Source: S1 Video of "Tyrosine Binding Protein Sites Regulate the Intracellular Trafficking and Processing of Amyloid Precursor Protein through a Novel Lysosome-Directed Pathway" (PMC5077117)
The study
The authors use live confocal imaging of SN56 cells, a mouse septal neuron x neuroblastoma hybrid line differentiated to a neuron-like form, to ask how amyloid precursor protein (APP) moves inside the cell and whether motifs in its cytoplasmic tail affect this.

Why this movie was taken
It is the wild-type, untreated case against which mutants and drug treatments are compared. Cells carry βAPP-paGFP (green; the last 112 amino acids of APP fused to a GFP that is only weakly fluorescent until hit by 405 nm light), LAMP1-mRFP (red, lysosome marker) and GalT-CFP (blue, Golgi marker). White circles mark the initial regions of 405 nm photoactivation over the Golgi; these regions were adjusted if the Golgi moved. Activation alternates with imaging for 15 min (label 'Photoactivating'), then imaging continues without it (label 'No Photoactivation'). Single panel, optical section 1 µm, one image every 30 s, at 37 °C; no clock is printed. Scale bar 5 µm.

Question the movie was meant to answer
After activation in the Golgi, where does green βAPP signal appear over time, and does it overlap with either marker?

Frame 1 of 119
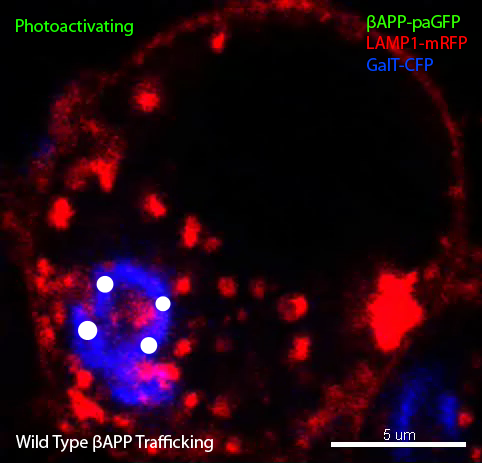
This SN56 cell makes APP as a membrane protein that passes through the Golgi, where adaptor proteins can read sorting motifs in its cytoplasmic tail. From other work, APP can go to the plasma membrane and be endocytosed, or travel more directly to endosomes and lysosomes; the route matters because β- and γ-secretases in these compartments can cut it to release Aβ. Photoactivation works as a pulse-chase: 405 nm light switches on only the βAPP-paGFP within the Golgi spots, so signal appearing elsewhere should mark protein that has left.

At the start, the Golgi, marked by GalT, forms a ring of ribbon beside a large unlabelled region that is probably the nucleus, and the four activation sites sit on that ribbon. LAMP1 compartments crowd around it and spread through the cytoplasm; one has a dim lumen and a brighter side, and a very large one, perhaps a cluster, lies near the border with a neighbour. Faint LAMP1 along the cell edge probably reflects a surface pool. LAMP1 also overlaps GalT at one end of the ring, either as protein in transit or as lysosomes pressed against the Golgi within the 1 µm section, so later overlap there will be ambiguous. No βAPP signal is detectable yet in either marked compartment, giving a clean baseline. The neighbour's Golgi carries no activation spots.

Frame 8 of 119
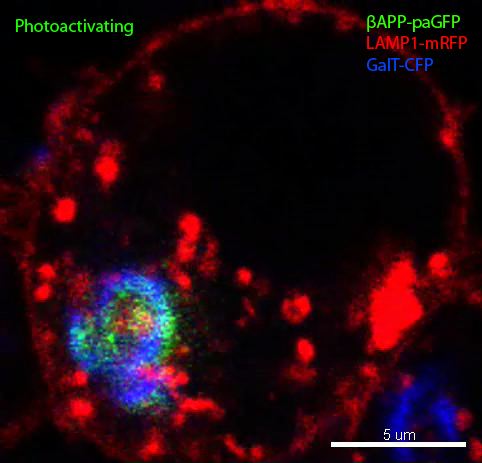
The activated βAPP pool is building up in the Golgi, as expected if repeated 405 nm pulses keep converting resident and newly arriving protein. Faint signal appears within the first 30 s or so, and by about 3.5 min βAPP overlaps much of the GalT ribbon, including the lower lobe away from the activation sites, probably by diffusing through connected membranes. The neighbour's Golgi stays dark, so activation is local.

βAPP also extends past GalT, along the nucleus-facing rim and into the ring's centre, where a small bright spot persists. These could be trans-Golgi network, forming carriers or nearby endosomes. Central βAPP overlaps the diffuse LAMP1 there, and one small LAMP1 compartment beside the rim now looks mixed. This may be early transfer, but stacked membranes or stray activation could also explain it. The larger LAMP1 compartments farther out still lack detectable βAPP, although several smaller ones have shifted, so clear long-range delivery has not yet appeared.

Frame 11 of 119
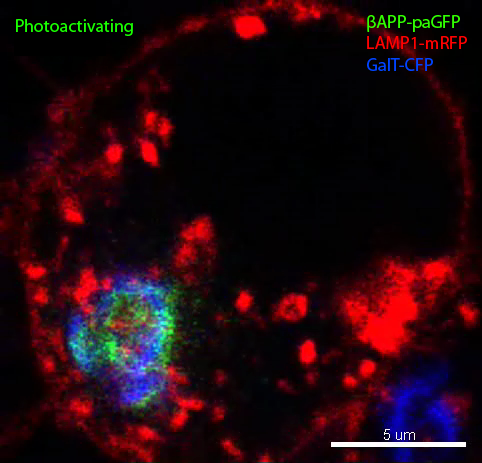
The Golgi still holds most of the activated βAPP after about 5 min. Its total has levelled off since about 4 min, so supply from repeated photoactivation probably roughly balances spread, exit and bleaching. βAPP remains strong along the nucleus-facing rim beyond GalT, now with a faint, grainy haze reaching into the cytoplasm there. The haze could be carriers too small or fast to resolve at 30 s intervals, or out-of-focus trans-Golgi membrane.

Evidence for early transfer to LAMP1 compartments has weakened: the small mixed compartment beside the rim is no longer distinct, and the central overlap has become patchier. The small bright βAPP spot on the inner side of the ring is strongest at about 4 min, blurs in one image and returns in almost the same place, with little LAMP1. It has now lasted about 2.5 min, as a trans-Golgi subdomain or a LAMP1-poor endosome would. It lies within 1 µm of an activation site, so it could also be labelled directly.

LAMP1 compartments are mobile throughout. One cluster comes to abut the Golgi, others appear near the cell edge by moving within or into the section, and the largest mass loosens, supporting a cluster. Those away from the Golgi still lack clear βAPP.

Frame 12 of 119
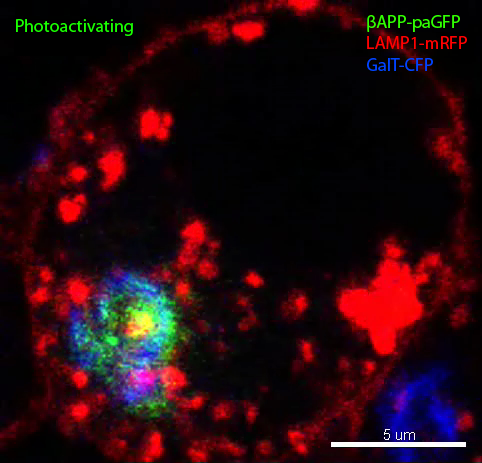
The cell now shows its strongest candidate so far for βAPP reaching a LAMP1 compartment. At about 5.5 min, a compact body inside the Golgi ring is bright for both markers, where the previous frame had only patchy overlap. Its βAPP exceeds the surrounding haze, which favours real cargo over chance stacking. The optical section has probably changed depth in the same 30 s: LAMP1 compartments alter throughout the cell, and Golgi βAPP jumps by about a quarter. The body was therefore probably already loaded and has come into the section, rather than filling on the spot, and its time of loading is unknown. Its position suggests a short transfer from the trans-Golgi, but direct activation of βAPP already in a nearby endosome remains possible.

A LAMP1 compartment just outside the nucleus-facing rim has a slight βAPP tint, too weak to call delivery. Another overlies GalT in the lower lobe with little βAPP, so contact with the Golgi alone does not make a compartment βAPP-positive. More distant LAMP1 compartments still lack it.

The large LAMP1 mass is compact again and covers nearly half as much area again as 30 s earlier, which also fits a change of depth more than growth.

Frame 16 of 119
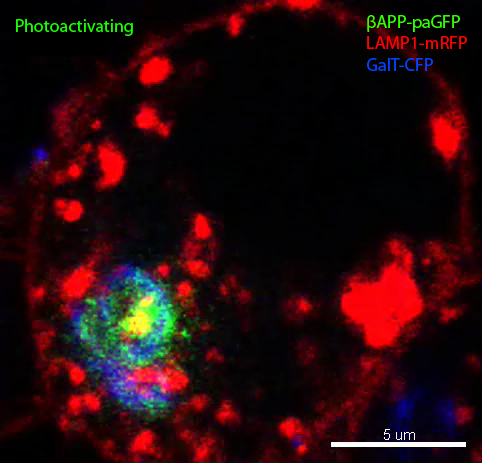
The LAMP1 body inside the Golgi ring is keeping its βAPP. The two markers have stayed together there from about 5.5 to 7.5 min, so this is more than the fleeting overlap seen earlier. The overlap fills most of the body, and a smaller double-positive spot lies beside it. βAPP over the LAMP1-rich area fluctuates without a sustained rise, so the movie shows retention, or supply matched by loss, rather than progressive filling. A further change of depth complicates the comparison, since the neighbour's Golgi faded abruptly at about 6 min, and direct activation so close to the Golgi is still possible.

βAPP also appears as small specks just outside the nucleus-facing rim, without clear LAMP1. These are candidate carriers, but they cannot be tracked between images. In the lower lobe, LAMP1 compartments pressed against GalT show only brief points of βAPP, so loading there is not established.

LAMP1 compartments newly in view near the cell edge lack detectable βAPP, so convincing overlap is still confined to the Golgi region.

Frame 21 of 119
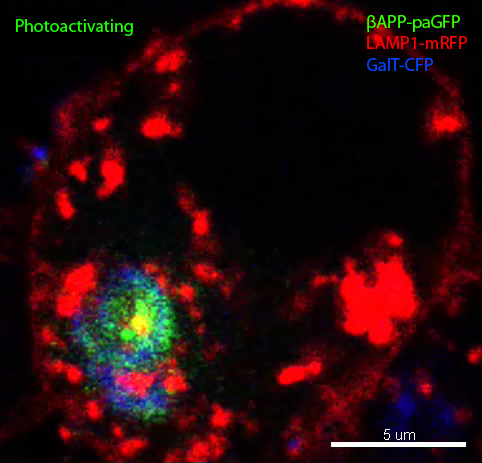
The Golgi remains the main βAPP reservoir at about 10 min, and the LAMP1 body inside its ring still carries βAPP. Overlap there has now lasted about 4.5 min, favouring a persistent association over chance crossing. The double-positive area has shrunk since 7.5 min, while βAPP within it stays about as bright, so the cluster has more likely rearranged, tilted or partly left the section than lost its cargo.

Beside it, βAPP has concentrated into a compact spot with little LAMP1, clearest now. This could be a trans-Golgi subdomain, a forming carrier or an early endosome. Its position next to the LAMP1 body would suit local transfer, but no fusion is visible.

A LAMP1 compartment at the lower lobe's edge repeatedly shows a βAPP point on its Golgi-facing side, brightest at about 8, 9 and 9.5 min. That could be a contact or transfer site, though the rest of the compartment stays βAPP-poor. Another LAMP1 compartment enlarges or gathers against the opposite side of the Golgi without clear βAPP, again showing that proximity alone is insufficient. The distant LAMP1 mass becomes more lobed, supporting a cluster; it and an elongated compartment newly in view nearby lack convincing βAPP.

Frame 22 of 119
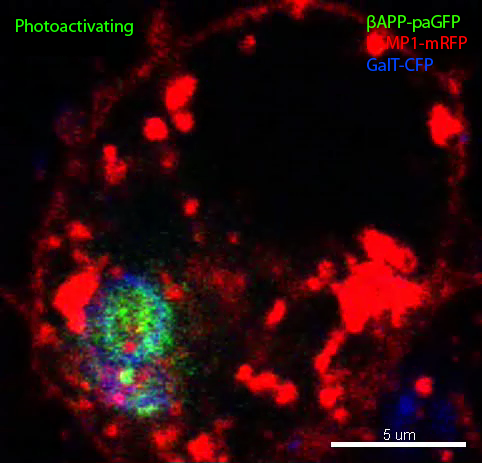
The optical section has probably shifted to a different depth in the cell, because LAMP1 compartments, the cell-edge LAMP1 and the Golgi outline all change within one 30 s interval. The double-positive body inside the Golgi ring is gone, leaving grainy βAPP with scattered traces of LAMP1. It more likely left the section or dispersed than lost its cargo, since degradation would rarely be this abrupt. The compact βAPP spot beside it is also gone.

A new compact βAPP spot lies in the lower lobe, about 1.5 µm away, overlapping GalT and perhaps some LAMP1. It could be the same spot after moving, or a separate trans-Golgi subdomain or endosome; one interval cannot distinguish these.

Away from the Golgi, the large LAMP1 mass is broader, with a strand extending from it, and a beaded LAMP1 row lies nearby, consistent with clustered lysosomes. None shows clear βAPP, so distant delivery is still not evident at about 10.5 min.

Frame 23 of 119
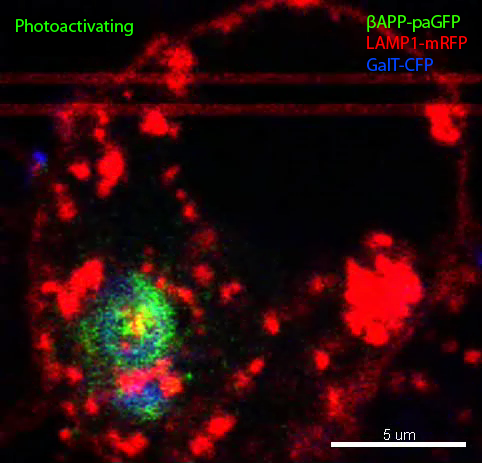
The double-positive body, or one like it, is back inside the Golgi ring at about 11 min, with compact βAPP and LAMP1 overlapping where only grainy traces remained 30 s ago. The section has probably moved back near its earlier depth, since the LAMP1 pattern across the cell resembles that at 10 min more than the image between. This strengthens the view that the body left the section rather than lost its cargo. The return is not exact, because the neighbour's GalT has faded further; the bands across the nuclear region are a scan fault, not LAMP1 structures.

βAPP is again strong along the nucleus-facing rim beyond GalT, consistent with trans-Golgi membrane. The compact βAPP spot in the lower lobe is no longer visible there, and LAMP1 compartments are back in that area, overlapping GalT but showing little βAPP. A tiny βAPP speck without LAMP1 lies just outside, possibly a carrier.

The large LAMP1 mass is rounder, its strand is gone, and the beaded row has broken up or left the section. These distant compartments still lack convincing βAPP.

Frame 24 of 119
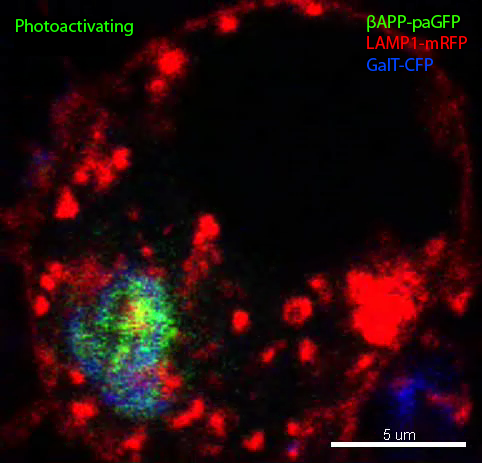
The double-positive region inside the Golgi ring is still present at about 11.5 min, now with more βAPP relative to LAMP1: a compact βAPP patch has LAMP1 mainly along one side. This could reflect further loading, but trans-Golgi membrane lying against the LAMP1 body would look similar. The section has probably shifted depth again, since GalT is broader and the neighbour's Golgi is back in view, so one interval cannot establish a gain.

Most of the LAMP1 crowding the lower lobe has gone, leaving GalT and βAPP there with a LAMP1 compartment at the edge. That overlap was therefore probably lysosomes lying against the Golgi, not a lasting transfer site. The βAPP speck outside it is also no longer distinct, though a faint haze remains.

Between the Golgi and the large mass, a LAMP1 compartment now shows a brighter rim around a dim interior, fitting LAMP1 in the limiting membrane of a late endosome or lysosome. Neither it nor its neighbours carry clear βAPP.

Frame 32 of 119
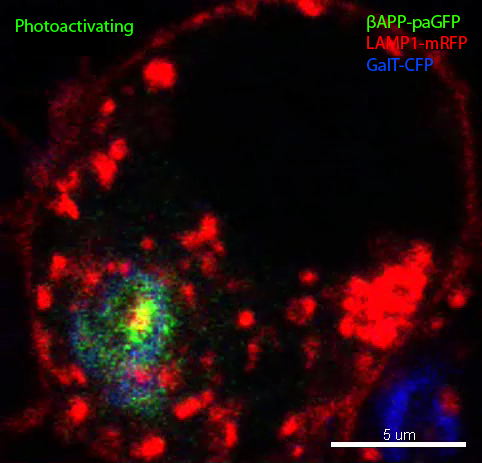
The cell is retaining βAPP in the LAMP1 body inside the Golgi ring while βAPP thins elsewhere along the ribbon. From about 12 to 15.5 min the two markers stay together in one compact place, without the disappearance seen at 10.5 min. βAPP in the body rises to a maximum at about 13 min and then settles back near its starting level, while Golgi βAPP as a whole falls by nearly a fifth. This favours a stable βAPP-carrying late endosome or lysosome beside the trans-Golgi, resupplied or slow to lose cargo, rather than one filling steadily. A βAPP-rich fringe with little LAMP1 still surrounds it, so closely apposed trans-Golgi membrane may contribute.

The thinning means that loss now exceeds new activation, through export, cleavage or bleaching. GalT has also been fading steadily here while the neighbour's unirradiated Golgi stays bright, so local bleaching of the CFP by 405 nm light is likely, and GalT dimming is a poor guide to focus.

In the lower lobe, LAMP1 again overlies GalT with little βAPP. The large LAMP1 mass now shows lobes and dim gaps, further supporting a cluster. The nearby compartment keeps its dim interior and brighter side, and the distant LAMP1 compartments still lack convincing βAPP, so detectable transfer remains local even late in activation.

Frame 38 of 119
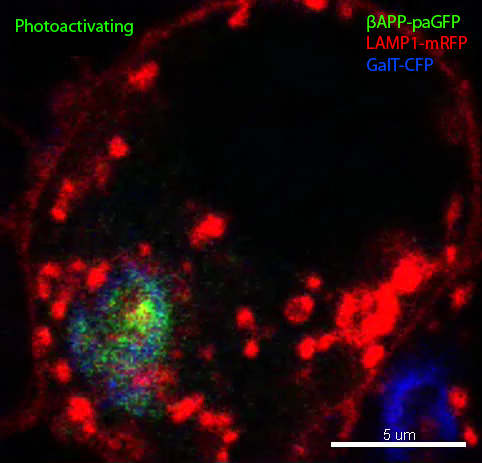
The βAPP-carrying LAMP1 body inside the Golgi ring is losing its clear definition. The overlap stays compact for the first minute or so, then fades and becomes patchy, leaving by about 18.5 min a weaker, βAPP-rich spot with less LAMP1. The LAMP1 body may have shifted within or partly out of the section, exposing adjacent trans-Golgi membrane; fusion, recycling or degradation cannot be inferred. This tempers my earlier reading of a stable, increasingly loaded lysosome, although association near the Golgi has been recurrent. βAPP still overlaps GalT across most of the ribbon, and activation is still labelled as on, so loss from the Golgi cannot yet be read as a chase.

The large LAMP1 mass narrows and separates into lobes, with smaller compartments beside it and a dim gap reappearing within it. This fits a lysosome cluster rearranging, though depth changes may contribute. Neither it nor the nearby dim-centred compartment, which stays in place, carries convincing βAPP.

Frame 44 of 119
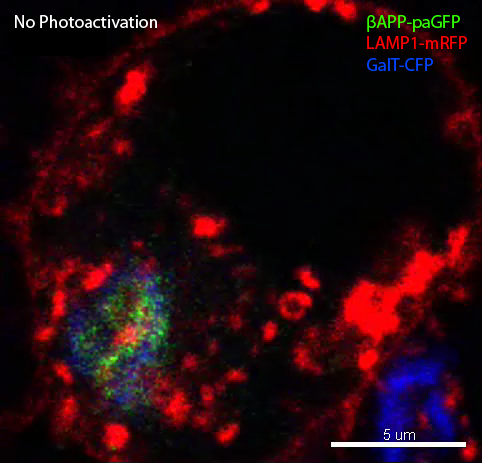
The Golgi has entered the chase: activation stops by about 19 min, so no fresh βAPP-paGFP is being switched on to replace what leaves. The βAPP-rich spot inside the ring persists for the first minute or so, then fades by about 20.5 min, leaving grainier βAPP along the ribbon. Total Golgi βAPP falls by about a tenth in 2.5 min while GalT holds level, so the ribbon is probably not simply leaving the section. Export from the trans-Golgi would fit, with some bleaching of paGFP possible.

A LAMP1 body reappears inside the ring over the last minute, flanked by βAPP with only partial overlap. If it is the earlier body, it has not clearly kept its βAPP, so the association still looks variable rather than a steadily filling lysosome.

Farther out, the dim-centred compartment now shows a nearly complete LAMP1 rim, strengthening the limiting-membrane reading. The large cluster closes its gaps and extends along the cell border. Neither carries convincing βAPP, so its fading at the Golgi is not matched by visible gain there.

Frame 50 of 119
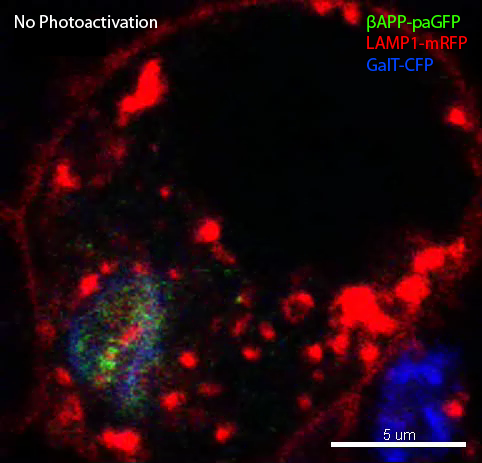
The Golgi is losing labelled βAPP as the chase continues. By about 24.5 min, roughly 5.5 min after activation stopped, Golgi βAPP has fallen by about 30%, and the nucleus-facing rim has thinned markedly. GalT stayed level until the last image, so export or cleavage without replacement explains this better than loss of focus, though bleaching of paGFP may add to it.

βAPP is held longest inside the ring. The LAMP1 body there stays in place as an elongated strip, and from about 23 min a compact βAPP-rich spot at its lower end partly overlaps LAMP1. This supports recurrent association near the trans-Golgi, but not complete filling of the body.

Between the Golgi and the dim-centred compartment, a small LAMP1 compartment in view since about 22.5 min carried at most faint βAPP; now, about 2.7 µm from the ribbon, it bears a compact βAPP spot. This is the first candidate for delivery farther out, by arrival of a small carrier or by the loaded part entering the section. Faint specks around the Golgi could be carriers.

The large LAMP1 cluster separates from its lobes along the border, and diffuse LAMP1 beside it gives way to compact bodies, through regrouping or movement into the section. None carries convincing βAPP.

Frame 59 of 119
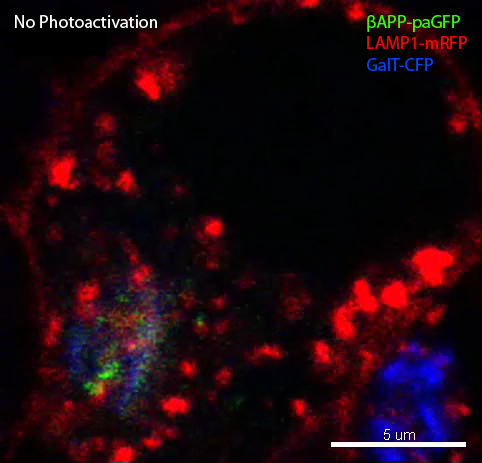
A small compartment carrying both βAPP and LAMP1 has been moving toward the Golgi. From 24.5 to 25.5 min it holds its βAPP in place; by 26.5 min what is probably the same body lies nearly 1 µm closer, and it settles about 1.7 µm nearer the Golgi than where it started. Apart from one or two weaker images, its two markers stay together for about 4.5 min. That is too long for a chance crossing and makes it the best evidence so far for βAPP in an endosome or lysosome outside the ring. Its inward travel would fit minus-end-directed microtubule transport. A separate βAPP speck without LAMP1 appears below it by about 25.5 min and barely moves, so it is more likely a tethered or slow compartment than a carrier in transit.

About 10 min into the chase, the Golgi's remaining βAPP is increasingly concentrated at one place inside the ring. From about 25.5 min the compact spot noted earlier persists and becomes a short, bright chain, partly overlapping LAMP1 at its lower end, while βAPP along most of the ribbon thins. This fits local gathering of labelled protein in a trans-Golgi subdomain or a late endosome beside it. Some of the contrast may come from focus, because the LAMP1 strip there has become diffuse.

The large LAMP1 mass splits into separate bodies along the border, confirming a cluster, and the dim-centred compartment fades, probably by leaving the section. Neither shows convincing βAPP.

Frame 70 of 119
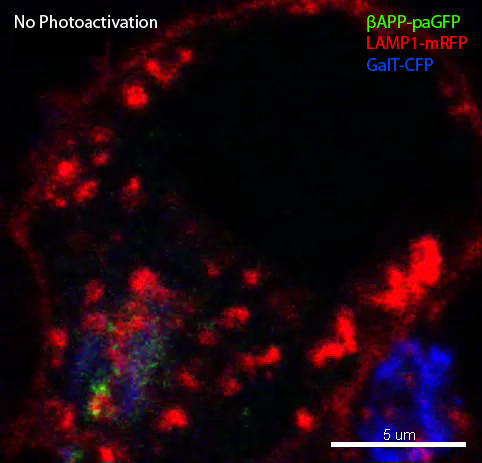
The Golgi is about 15 min into the chase, and the βAPP it keeps is increasingly confined to one site at the ring's lower end. The short chain there shortens into a compact pair: a βAPP-rich spot capping a LAMP1 body that carries βAPP throughout. From about 30 to 34.5 min the two stay together with varying overlap, the most sustained association of the chase. This favours a late endosome or lysosome holding βAPP beside trans-Golgi membrane, though entry into its lumen is not resolved. The ribbon's βAPP and GalT are faint, while the neighbour's GalT stays bright, so bleaching by imaging alone is an unlikely cause; depth or earlier 405 nm exposure could contribute.

The small double-positive compartment that moved in from farther out stays parked about 1.4 µm outside the ribbon. Its βAPP remains distinct, with LAMP1 over or beside it, until about 33 min, then fades. It was therefore visible for over 8 min; cleavage, dispersal or leaving the section could each end it. The LAMP1-free speck below it still barely moves.

A small GalT patch with βAPP enters view below the Golgi from about 33.5 min, probably an outlying Golgi fragment.

The LAMP1 bodies along the border briefly line up as a chain, then regroup into two clusters, still without convincing βAPP.

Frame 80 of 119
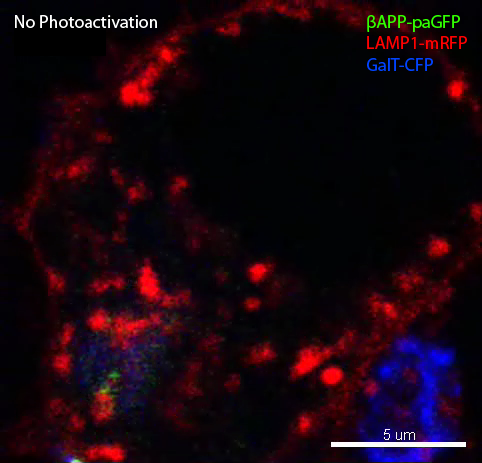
The Golgi has lost most of its labelled βAPP by about 39.5 min, some 20 min into the chase, and the LAMP1 body at the ring's lower end is now its clearest holder. The two markers stay together there throughout, but the βAPP-rich cap dims into a short trail of specks and the body becomes more LAMP1-rich. Trans-Golgi βAPP leaving or passing into the body would fit, as would refocusing; because βAPP in the body does not clearly rise, net filling is not shown.

The outlying GalT patch below the Golgi stays βAPP-bright and now abuts a LAMP1 body, with overlap at the contact. That is a possible second transfer site, though it is cut by the image edge. LAMP1 compartments lining the opposite end of the ring remain without clear βAPP.

Along the border, the farther LAMP1 cluster compacts, shrinks, then breaks into dim patches, probably dispersing or leaving the section. The nearer one contracts, and a round LAMP1 body appears beside it. Neither carries convincing βAPP.

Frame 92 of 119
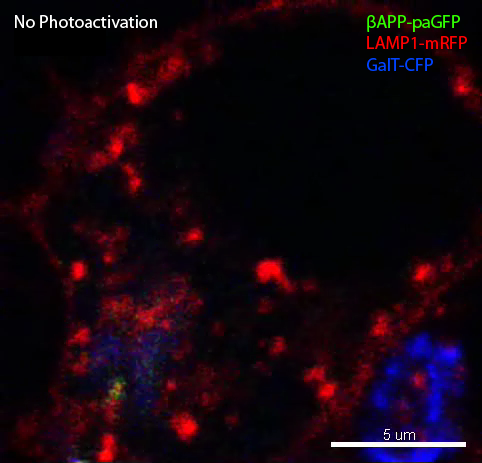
The last compact βAPP site in this cell is still holding some cargo about 26 min into the chase, but shrinking. At the ring's lower end, βAPP sharpens into bright points by about 41.5 min and overlaps LAMP1 along a short streak until about 43.5 min. It then contracts to a small double-positive spot by 45.5 min, as the LAMP1 body around it becomes diffuse. The trend toward a LAMP1-rich body noted earlier therefore did not continue, so the balance of markers probably reflects rearrangement or depth as much as filling. Lysosomal degradation, γ-secretase cleavage or onward transport could each remove signal, but none is resolved here.

Beside the Golgi, a LAMP1 patch blurs, returns elongated and rounds up, without clear βAPP. Along the border, one of two apposed LAMP1 bodies spreads and fades by 44.5 min, and two small ones remain, probably through movement or partial exit from the section. Neither they nor the steady body beside the nucleus carry convincing βAPP, so detectable transfer remains local.

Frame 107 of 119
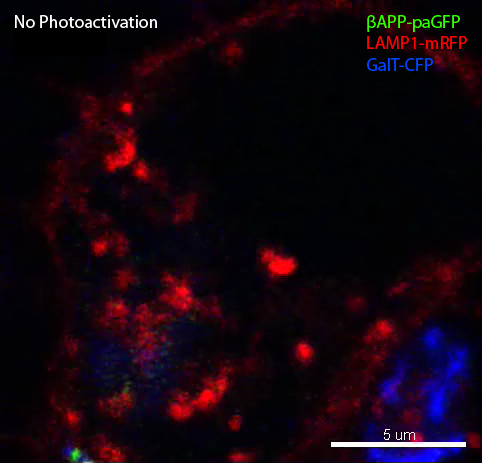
The βAPP pool in the main Golgi is nearly exhausted about 34 min into the chase. At the ring's lower end, the double-positive spot stays compact until about 48 min, spreads into a grainy patch, and by 53 min is mostly LAMP1 with a weak βAPP fringe. Exit, degradation or cleavage could all contribute, as could the spot tilting or drifting out of the section, since GalT is faint there too.

The clearest βAPP is now a compact spot on the outlying GalT patch, which has moved further into view. The nearby LAMP1 body lacks clear βAPP and sits apart from it, weakening my suggestion of a second transfer site there.

LAMP1 compartments keep regrouping: the round body beside the Golgi becomes a lobed chain, probably through neighbours docking, while the body beside the nucleus extends a beaded tail around 47–48 min and then compacts. Fusion or fission is not resolved. None carries convincing βAPP, so distant accumulation remains undetected.

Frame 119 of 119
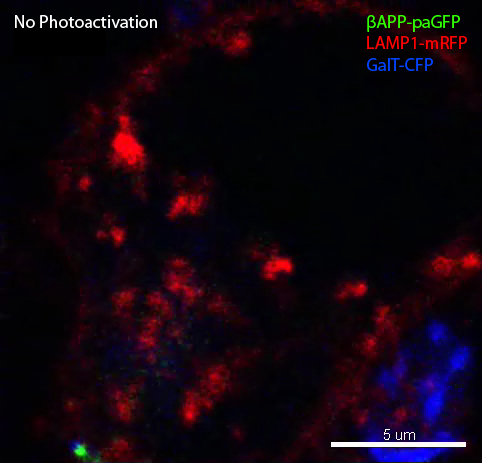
The main Golgi has almost no detectable βAPP left at about 59 min, some 40 min into the chase; only a few grains remain amid diffuse LAMP1. The double-positive site inside the ring does not recover. Exit, lysosomal degradation and secretase cleavage could all contribute; in earlier work on these cells, γ-cleavage frees the tail with its paGFP into the cytoplasm, so signal disappears where cleavage occurs (PMC4237969). GalT is also very faint, so earlier bleaching or depth plays a part.

The outlying GalT patch does the opposite: its compact βAPP spot brightens by roughly a third to a half from 53 to 59 min while GalT there does not rise. This argues against imaging bleach as the main cause of loss elsewhere. βAPP may be gathering there, though the spot could also be moving more fully into the section. Its LAMP1 neighbour stays βAPP-negative, so this looks like retention or local concentration rather than lysosomal delivery.

LAMP1 compartments remain active. The mass near the cell edge stretches into a rod around 56–58 min, then compacts, while a thin LAMP1 strand nearby thickens and shortens, as would fit clustered or tubulating lysosomes being pulled along microtubules.

Across the movie, βAPP–LAMP1 overlap appears beside the Golgi within minutes and in one small body outside the ring during the chase, while the large distant LAMP1 compartments never visibly accumulate βAPP. That favours short-range transfer, with rapid loss after delivery possible but unproven.

